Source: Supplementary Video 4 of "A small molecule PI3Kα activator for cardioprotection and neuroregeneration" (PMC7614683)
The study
The authors test what 1938 does to the lipid kinase PI3Kα, which makes the lipid PIP3 in the plasma membrane, using purified proteins, cultured cells and rodent tissues.

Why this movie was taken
It belongs to a set of live recordings of human A549 lung carcinoma cells; companion movies show wild-type cells given vehicle or 1938. Here the cells are PIK3CA knockout, so they lack p110α, the catalytic subunit of PI3Kα. They express a GFP-tagged PIP3 biosensor (PH-ARNO-I303Ex2), shown in greyscale. TIRF microscopy images only the thin layer next to the coverslip, including the plasma membrane there; more biosensor at the membrane gives a brighter signal. After a baseline, 1938 is added, then BYL719 (a PI3Kα-selective inhibitor, 0.5 µM) on top; labels at bottom left give the treatment. Single panel, 41 frames, one every 3 min, 2 h in total; the clock reads "min" but appears to be hours:minutes. Scale bar 11 µm.

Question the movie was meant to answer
In cells without p110α, does the PIP3 biosensor signal at the membrane change after 1938 and then BYL719 are added, and if so when and where?

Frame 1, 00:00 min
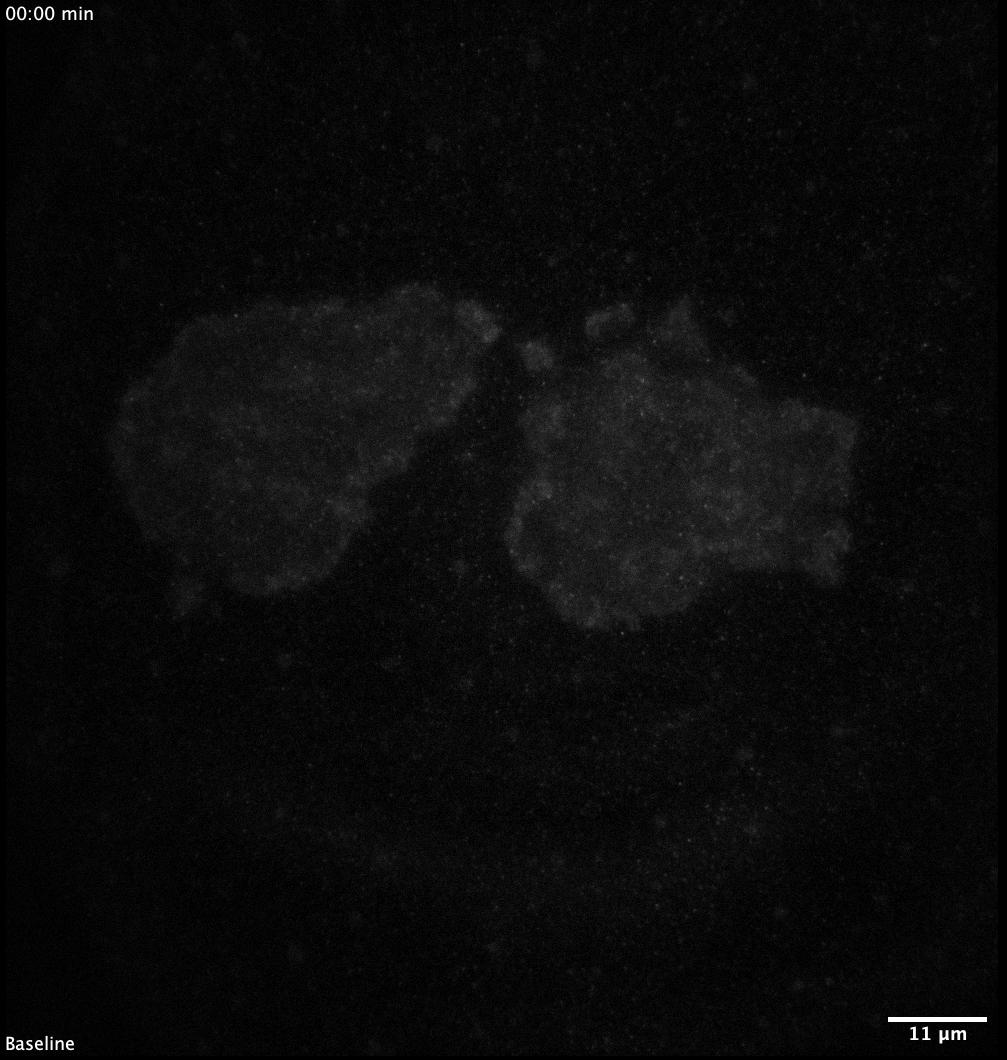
Two neighbouring lung carcinoma cells are resting on the coverslip with little PIP3 biosensor concentrated at their basal membrane. In a normal cell, class I PI3Ks are recruited and activated by growth factor receptors and Ras, and they phosphorylate PIP2 in the inner leaflet to make PIP3. The PH domain of ARNO binds that lipid, so the GFP biosensor moves from cytosol to membrane, while phosphatases such as PTEN and SHIP2 keep removing PIP3. These cells lack p110α, so any PIP3 they make must come from other isoforms, probably mostly p110β in epithelial cells. The experiment asks whether 1938 can raise PIP3 without p110α; a rise here would point to another target, and BYL719 would then have little PI3Kα to inhibit.

At baseline both footprints carry a dim, nearly even signal, only slightly stronger along some margins and in small adherent patches between and above the cells, which are probably tips of protrusions touching the glass. Those edges could hold a little more PIP3 or simply be pressed closer to the coverslip. Unbound cytosolic biosensor also lies within the TIRF layer, so this faint glow does not by itself prove that PIP3 is present.

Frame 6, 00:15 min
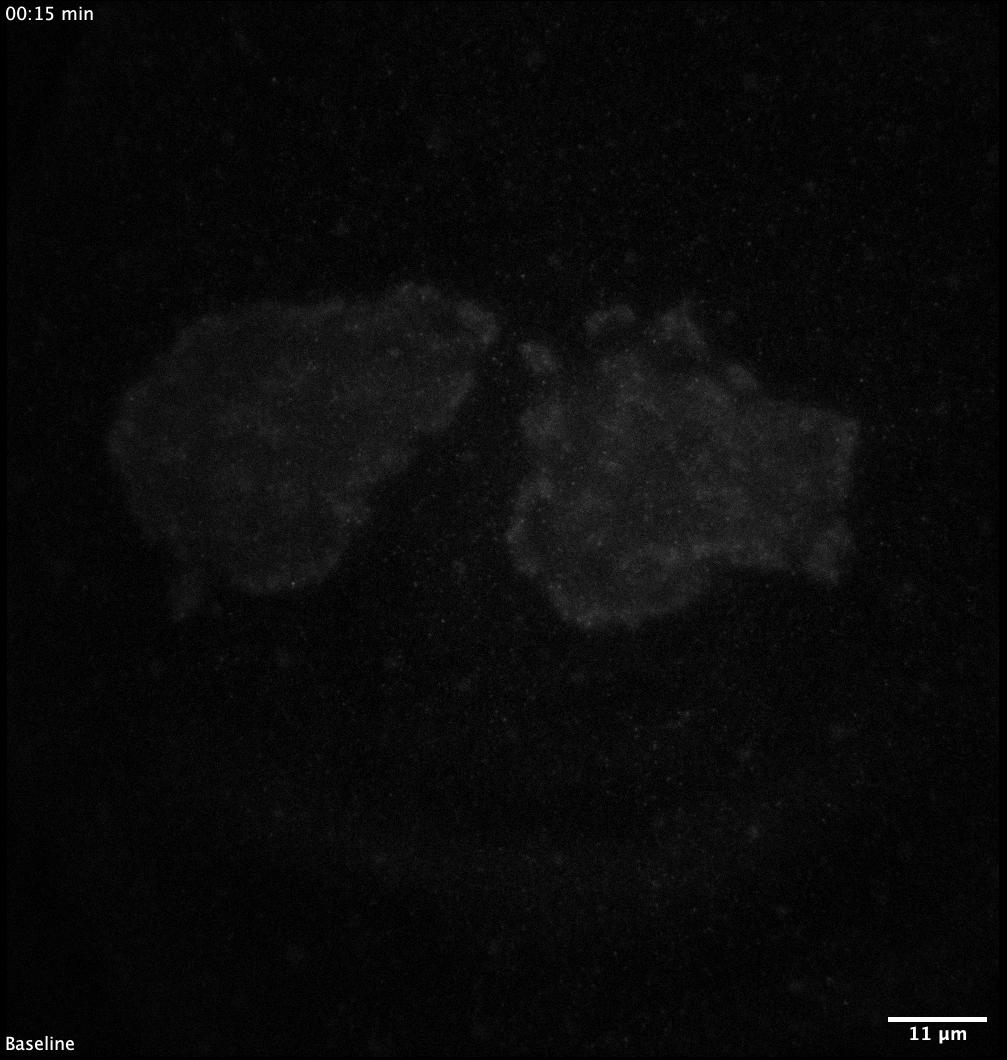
Both p110α-null cells hold a nearly steady, low level of biosensor at the basal membrane through 15 min of baseline, with no sustained rise or wave of recruitment across either footprint. PIP3 turns over quickly in cells, within seconds to minutes, so a flat signal over this time suggests that any synthesis by the remaining isoforms is balanced by phosphatases, or that there is too little PIP3 to detect above unbound biosensor.

The cells also stay put: their outlines barely shift, and the small attached patches between and above them remain in place, which suits stable contacts with the glass better than active ruffling. The right cell's left rim stays about a fifth to a third stronger than its interior at every time point, so it is a standing feature rather than a burst of recruitment. A small patch at the right cell's upper shoulder gains about 20% by 15 min and stands apart from the footprint, either through closer contact or a little local PIP3. The left cell's glow is several percent weaker than at the start, but bleaching could explain that as well as PIP3 loss. This gives a near-stable reference, so a sudden or lasting rise after 1938 should stand out.

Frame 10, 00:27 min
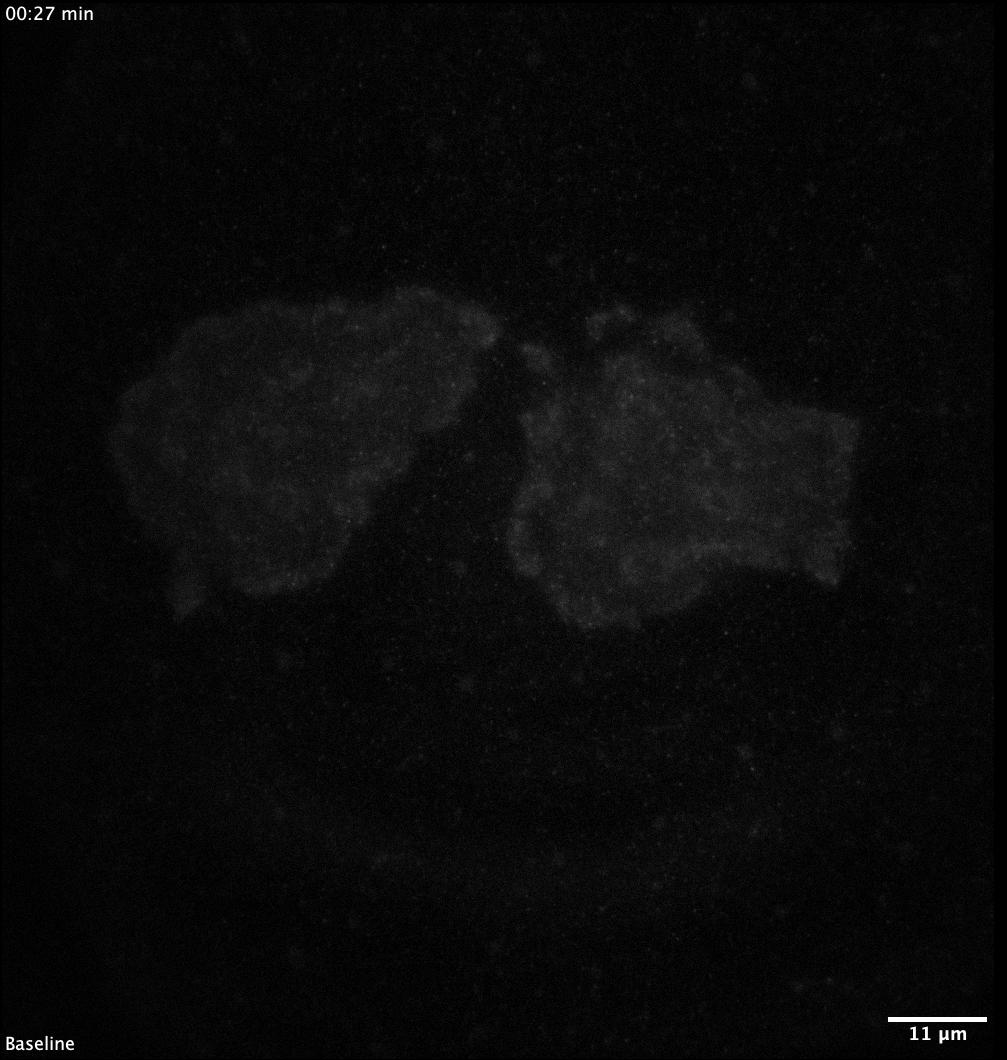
The p110α-null cells still show no net rise in PIP3 biosensor at the basal membrane by 27 min, before any drug is added. Both footprints keep their dim, nearly even glow, and the right cell's left rim and the band just inside its lower margin remain modestly stronger than the interior, as before. The right cell is about 5% dimmer than at 15 min, a drift that bleaching could produce without any loss of PIP3.

The cells remain spread and anchored. The patch at the right cell's upper shoulder, which had stood out at 15 min, stays bright for about 9 min and then fades back to the level of the footprint by 27 min. Such a local, reversible change probably reflects membrane settling closer to the glass and easing off again, though a brief pocket of PIP3 made by the remaining isoforms cannot be excluded. With no growing lamellipodium and no recruitment that lasts, there is no sign of a burst of PI3K signalling. Any slow downward drift after 1938 should therefore be read against this baseline trend.

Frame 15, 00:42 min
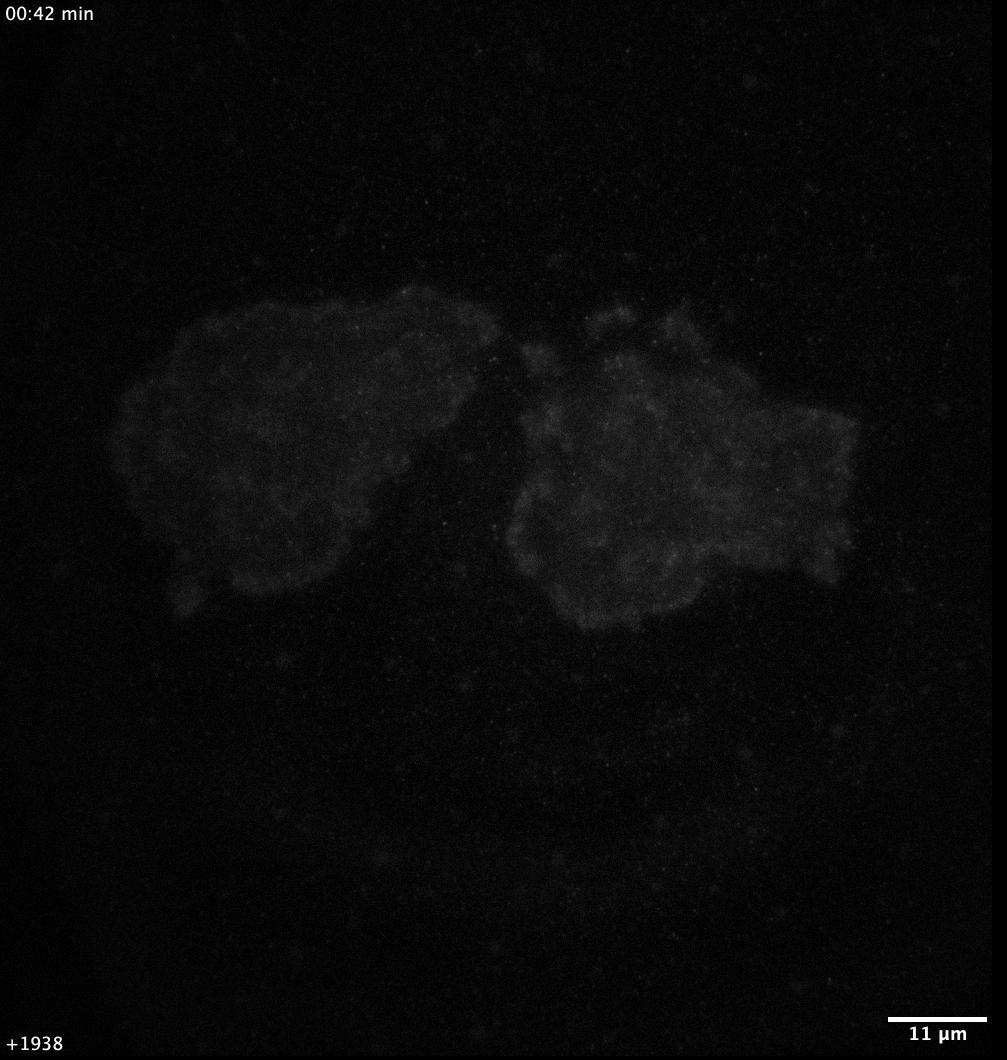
The p110α-null cells do not answer 1938 with PIP3: the biosensor at the basal membrane stays at its low baseline level from 30 min, when the 1938 label first appears, through 42 min. Neither footprint brightens, and no margin gains a lasting band of recruitment. Both look level or slightly dimmer, in line with the drift seen before the drug. Because PIP3 forms and turns over within seconds to minutes, 12 min should be ample for a direct kinase activator to show an effect. The flat signal therefore argues against strong activation of p110β or other remaining isoforms, and against broad phosphatase inhibition, though a small rise could hide beneath unbound biosensor.

The cells also do not start spreading or ruffling; only the right cell's upper protrusion narrows slightly, a change as small as those at baseline. This fits 1938 needing p110α, but nothing here yet proves that this pair's biosensor could report a rise, so the wild-type companion matters.

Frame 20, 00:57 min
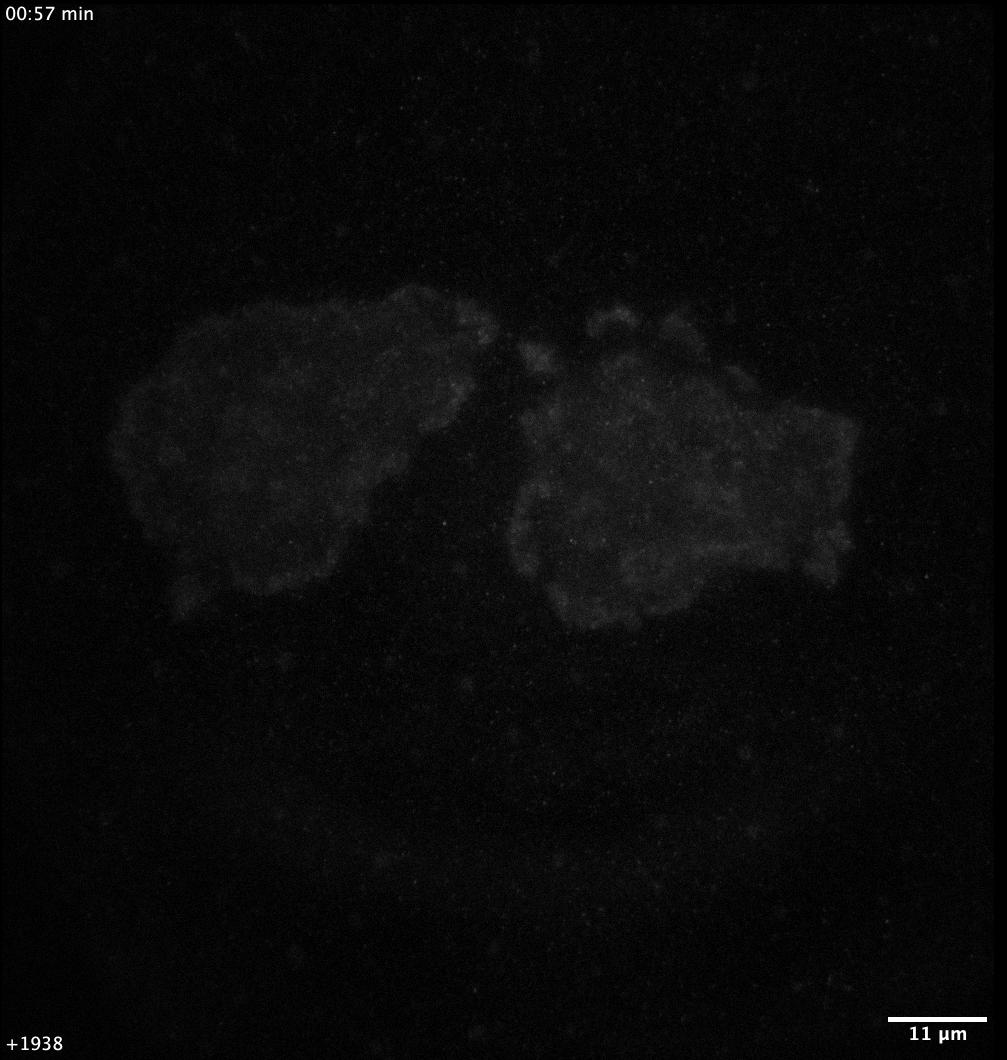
The p110α-null cells still make no detectable extra PIP3 after about 27 min in 1938: the biosensor stays dim and nearly even across both basal membranes, with no wave or lasting gain over either footprint. This extends the earlier result by making a merely delayed response less likely, including one built up indirectly through slower feedback onto p110β.

What does shift slightly is the periphery where the cells face each other and above the right cell. The attached patch between the cells and the arc above the right cell stand out more by 57 min, and the left cell's margin facing its neighbour brightens at this one time point, by about a quarter over 54 min. A sliver at the right cell's upper shoulder again stands apart from the main footprint, as it did at 15 min, because the membrane just behind it dims. That membrane has probably lifted off the glass a little, leaving the tip attached. Slight local PIP3 enrichment at these contacts cannot be excluded, but similar brightenings came and went before any drug, and neither cell spreads, so they do not look like a PI3K response.

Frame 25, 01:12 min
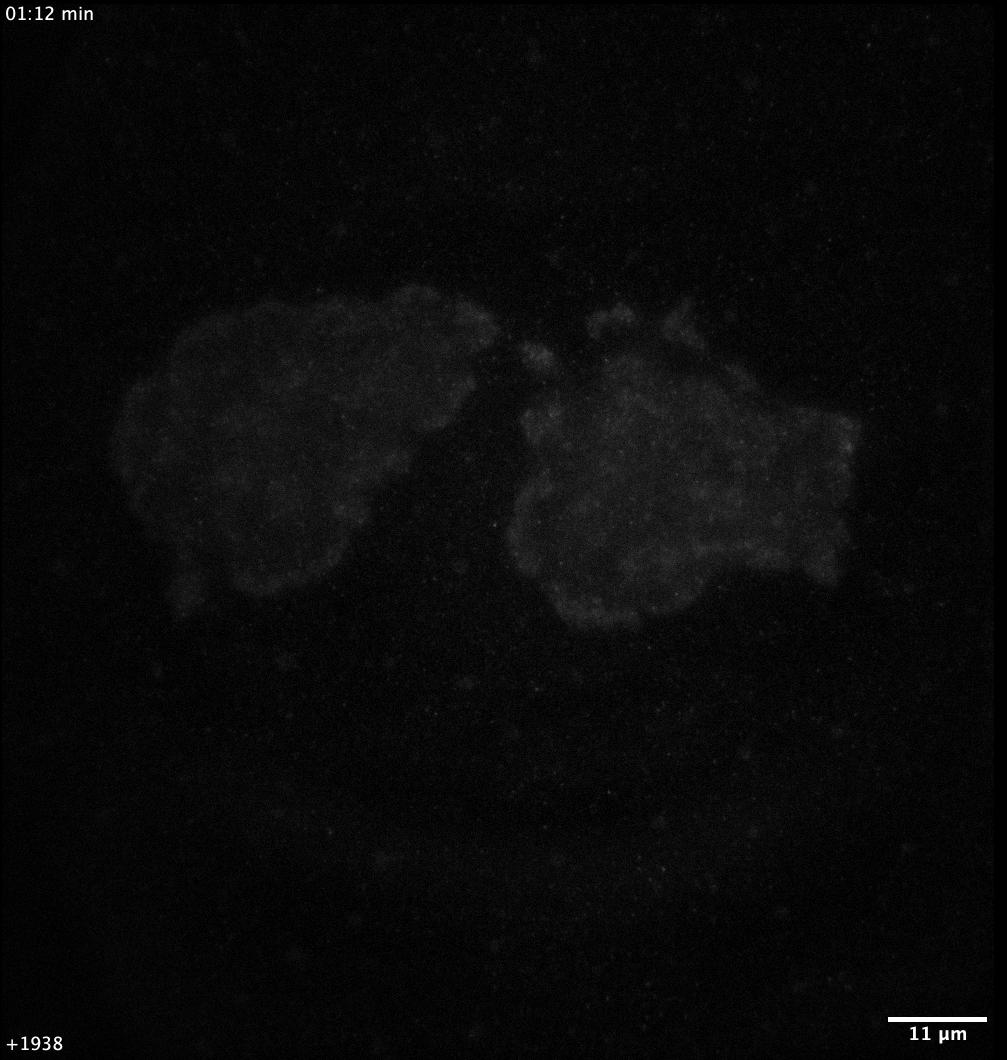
The p110α-null cells still make no detectable extra PIP3 after about 42 min in 1938. Biosensor stays dim and nearly even across both basal membranes. The right cell's left rim remains stronger than its interior throughout, but it is near the weak end of its usual range by 01:12, so no band of recruitment is building there. With no rise over this longer exposure, slow drug entry becomes a poor explanation for the missing response. In the wild-type companion movie the biosensor already rises by at least half in the first frame labelled 1938, so drug delivery and sensing can be that fast in this assay.

The cells also neither spread nor retract. The right cell's upper protrusion changes from a blunt patch to a more pointed one and the gap behind it darkens a little, while the arc and the patch between the cells hold their places, probably because small contacts are adjusting to the glass. The shoulder sliver stays apart without separating much further, so the lifting suggested at 57 min was a local, non-progressing change.

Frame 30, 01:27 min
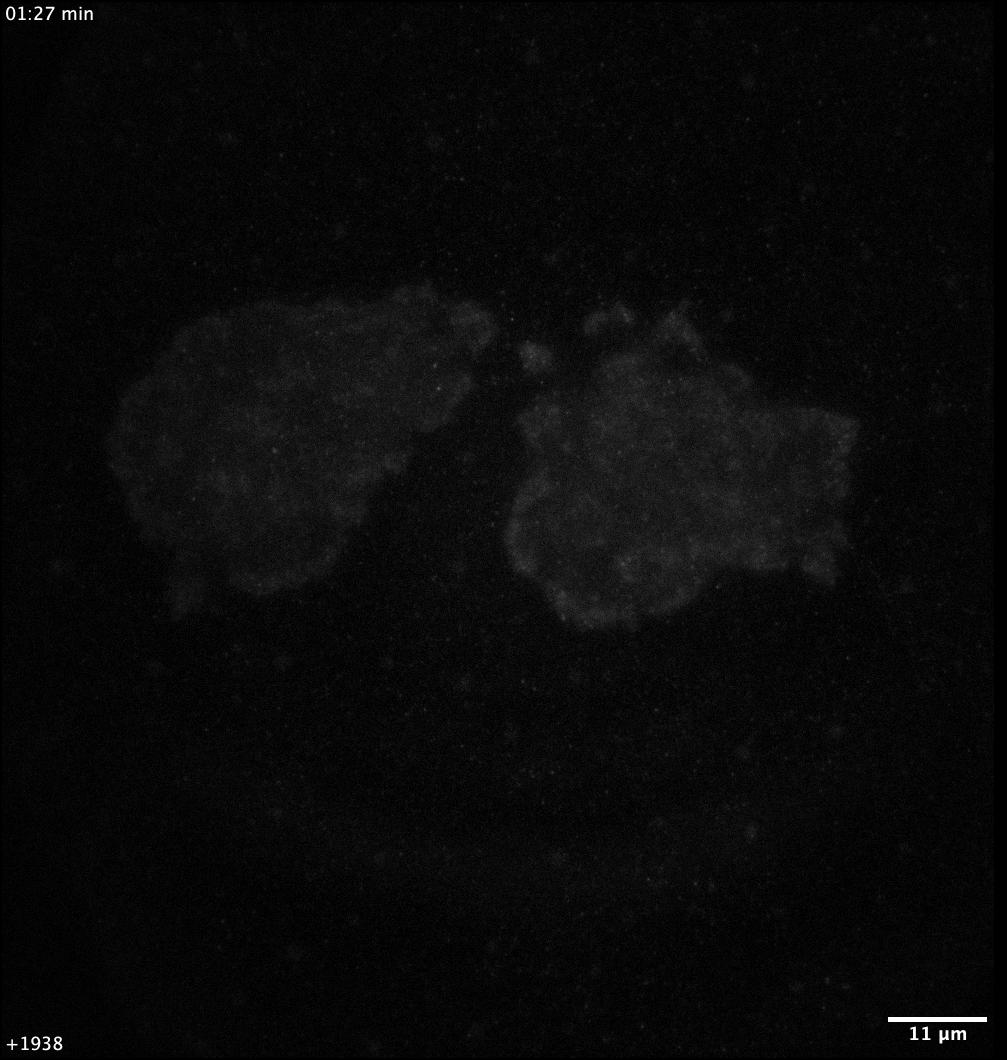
The p110α-null cells still make no detectable extra PIP3 after about 57 min in 1938, in the last time point labelled with 1938 alone. Biosensor stays dim and nearly even across both basal membranes, and the right cell's left and lower rims remain modestly stronger than the interior, as they have been since baseline. Nearly an hour without a rise makes a slow, indirect effect of 1938 on the remaining isoforms still less likely.

The one small change is at the right cell's upper shoulder, where the sliver that looked separate now blends back into the main footprint, and the dark gap beneath the pointed protrusion narrows. The membrane there has probably settled back onto the glass, which supports the earlier idea of a local, reversible lift. The regained area is no brighter than the rest of the footprint, so it fits renewed contact better than PIP3-driven protrusion.

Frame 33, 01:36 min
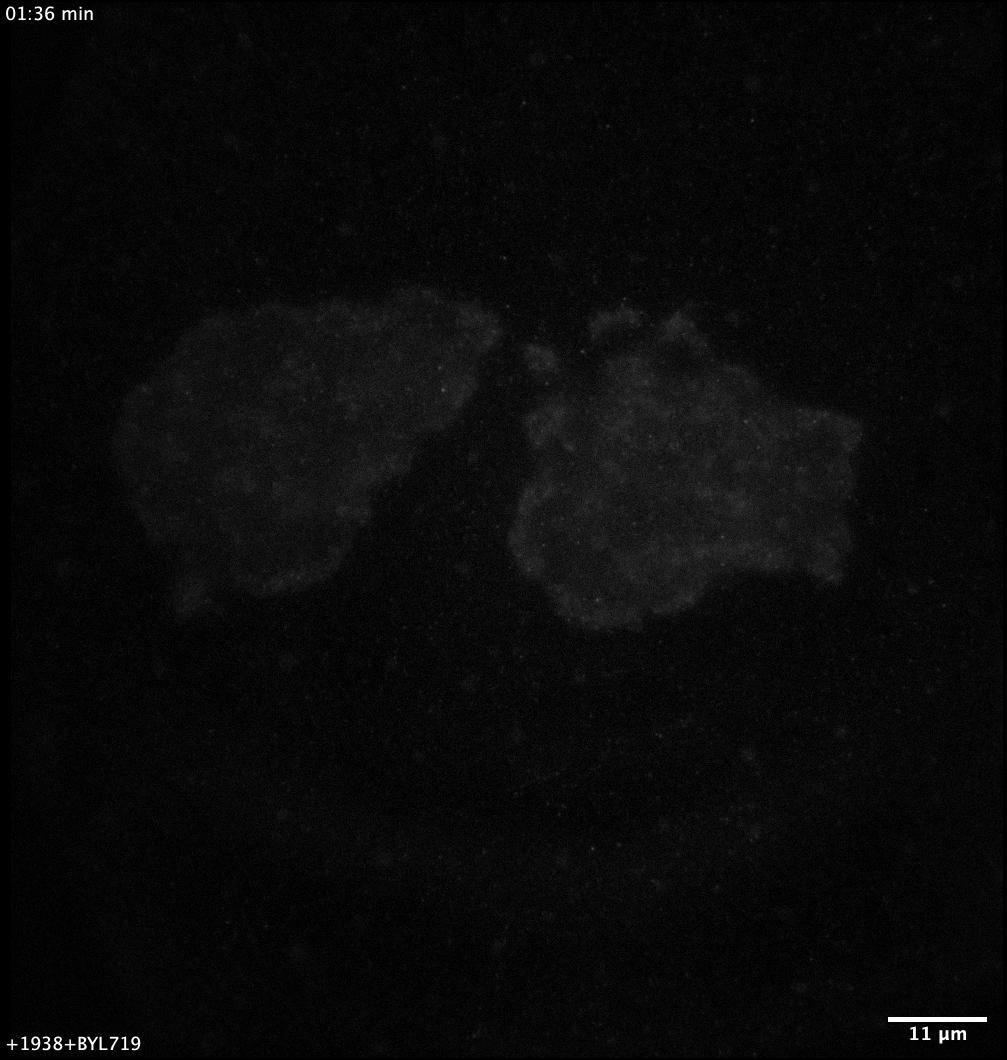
The p110α-null cells show no clear loss of biosensor from the basal membrane when BYL719 joins 1938. The right cell holds its level from 01:30, when the label first shows the inhibitor, through 01:36. The left cell is about 5 to 7% dimmer than at 01:27, a change close to its ordinary flicker and to the slow drift seen before. PIP3 disappears within minutes once its synthesis stops: in the wild-type companion, the 1938-driven signal is gone in the first frame labelled BYL719. The absence of such a fall is expected here, because the inhibitor's main target is missing and 1938 had built no signal to reverse. The remaining glow could be unbound biosensor or a little PIP3 from p110β, which 0.5 µM BYL719 should largely spare, and this result cannot separate the two.

The right cell's slightly stronger band just inside its lower margin is still there from 01:30 to 01:36. It has been present since baseline and neither grows nor pushes the edge outward, so uneven contact with the glass is more likely than fresh PIP3 synthesis. Neither cell retracts, and the attached patches persist, so adding the inhibitor has no obvious effect on adhesion over these minutes.

